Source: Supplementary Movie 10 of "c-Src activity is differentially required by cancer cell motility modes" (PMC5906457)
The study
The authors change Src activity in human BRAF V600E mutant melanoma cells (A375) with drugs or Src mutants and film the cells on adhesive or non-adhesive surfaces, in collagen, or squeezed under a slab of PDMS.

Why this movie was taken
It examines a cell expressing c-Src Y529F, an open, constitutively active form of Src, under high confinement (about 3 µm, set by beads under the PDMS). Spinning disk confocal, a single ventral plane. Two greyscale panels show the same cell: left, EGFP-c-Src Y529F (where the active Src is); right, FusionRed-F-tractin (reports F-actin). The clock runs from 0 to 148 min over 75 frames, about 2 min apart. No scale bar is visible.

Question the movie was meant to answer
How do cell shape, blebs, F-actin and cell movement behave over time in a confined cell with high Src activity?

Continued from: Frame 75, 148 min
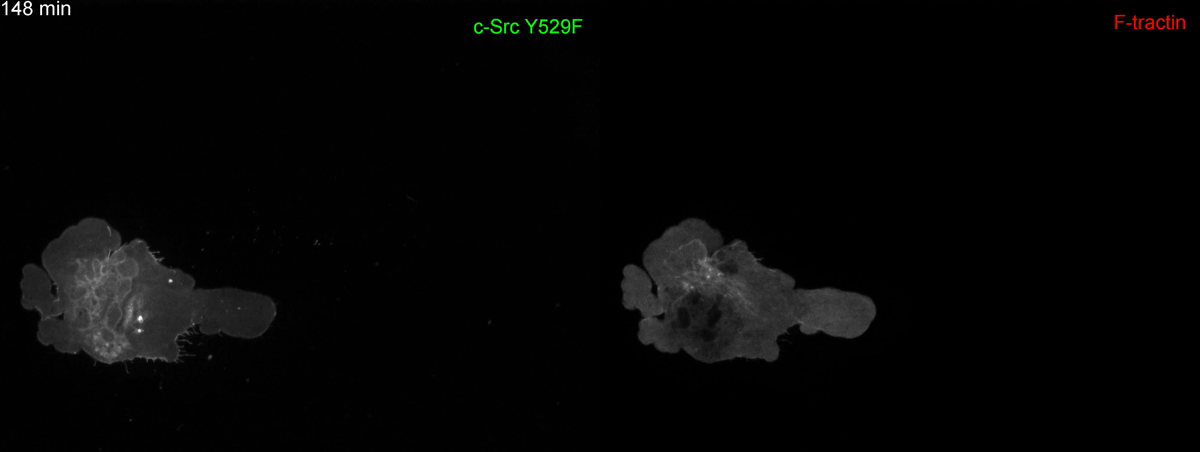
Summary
This confined melanoma cell behaves like a pressurised sac of fixed volume. Where cortex detaches or fails, cytoplasm inflates a bleb poor in dense actin; F-tractin later brightens around many lobes or at their necks, and the lobes shrink, probably under myosin contraction. The cycle at 50–52 min and the rimmed stub at 68–70 min show this well.

Outflow switched sides within minutes, notably at 26–28, 44–46, 72–74 and 84–88 min, often as another lobe emptied. About 18% of the footprint was replaced every 2 min, yet while the cell lay wholly in view its total footprint stayed within about 2% of its mean, as expected if cytoplasm is exchanged under a ceiling of fixed height. The long arms at 124 min made the cell briefly polarised, but by 148 min it was blebbing at many sites again.

The nucleus nevertheless advanced about 2.6 diameters overall, in steps of 0.15–0.5 diameter between notes. It usually moved toward the side holding the Src network and, in the first half, the actin puncta, rather than after any arm. From 74 min it moved about 1.3 diameters while Src-bearing remnants stayed fixed on the glass, so this is not stage drift. The cell therefore migrated slowly, with unstable fronts.

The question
The movie answers much of it. Cell shape changed continually, with blebs and beaded arms extending and withdrawing throughout (0, 46, 74, 106 and 148 min). New lobes mostly carried dim F-tractin, while many shrinking lobes and their necks gained actin (50, 68 and 84 min). Actin also persisted beside the nucleus as puncta or bundles, in changing arrangements. The cell crept away from Src-bearing remnants (74, 106 and 148 min), without a lasting leader bleb.

The recording is identical to the study's high-confinement c-Src Y529F movie and carries no drug label, so confinement without CK-666 is the likely condition. In the companion movies, a confined EGFP control cell also blebbed in many directions at first, but formed one large leader bleb by about 72–80 min and left the field by about 112 min; a cell with kinase-dead Src formed a leader bleb by about 62 min. Later work from the same field states that leader bleb migration requires low Src activity (PMC8423822). The comparison agrees with that, but each condition is one cell and a cell with wild-type Src also kept several thin blebs for hours, so cause is not proved. Myosin, pressure and cortical flow were not measured here; in a companion active-Src cell, myosin light chain was concentrated in the cortex at bleb bases and dim in large blebs, which fits the contraction proposed above.

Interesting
1. Active Src starts as a mottled patch beside the nucleus, forms a honeycomb by 28 min and larger loops by 74–148 min, the largest around F-tractin-dark pockets. Confinement or Src may promote vacuoles or macropinosomes; nucleoli are unlikely, since Src rims the large pockets, although ventral membrane folds remain possible. Confidence is moderate that the network coarsens and holds vacuoles, low on their origin. Dextran uptake, a membrane dye and a nuclear dye, imaged in z-stacks, would distinguish these.

2. The body creeps in one broad direction although blebs reverse, usually toward the Src network. Weak adhesion or a stable internal asymmetry could bias it, or the network may simply sit on the side that leads. Confidence is high for displacement, low for mechanism. Tracking many cells on non-adhesive coating, with myosin and centrosome markers, would test this.

3. Src-bearing fragments remain on vacated glass, some from about 48 min to the end. They may be broken retraction fibres, so membrane and Src are lost during movement. Confidence is high that remnants persist, moderate on their origin. Paxillin, integrin and membrane labelling, with a kinase-dead Src comparison, would help.

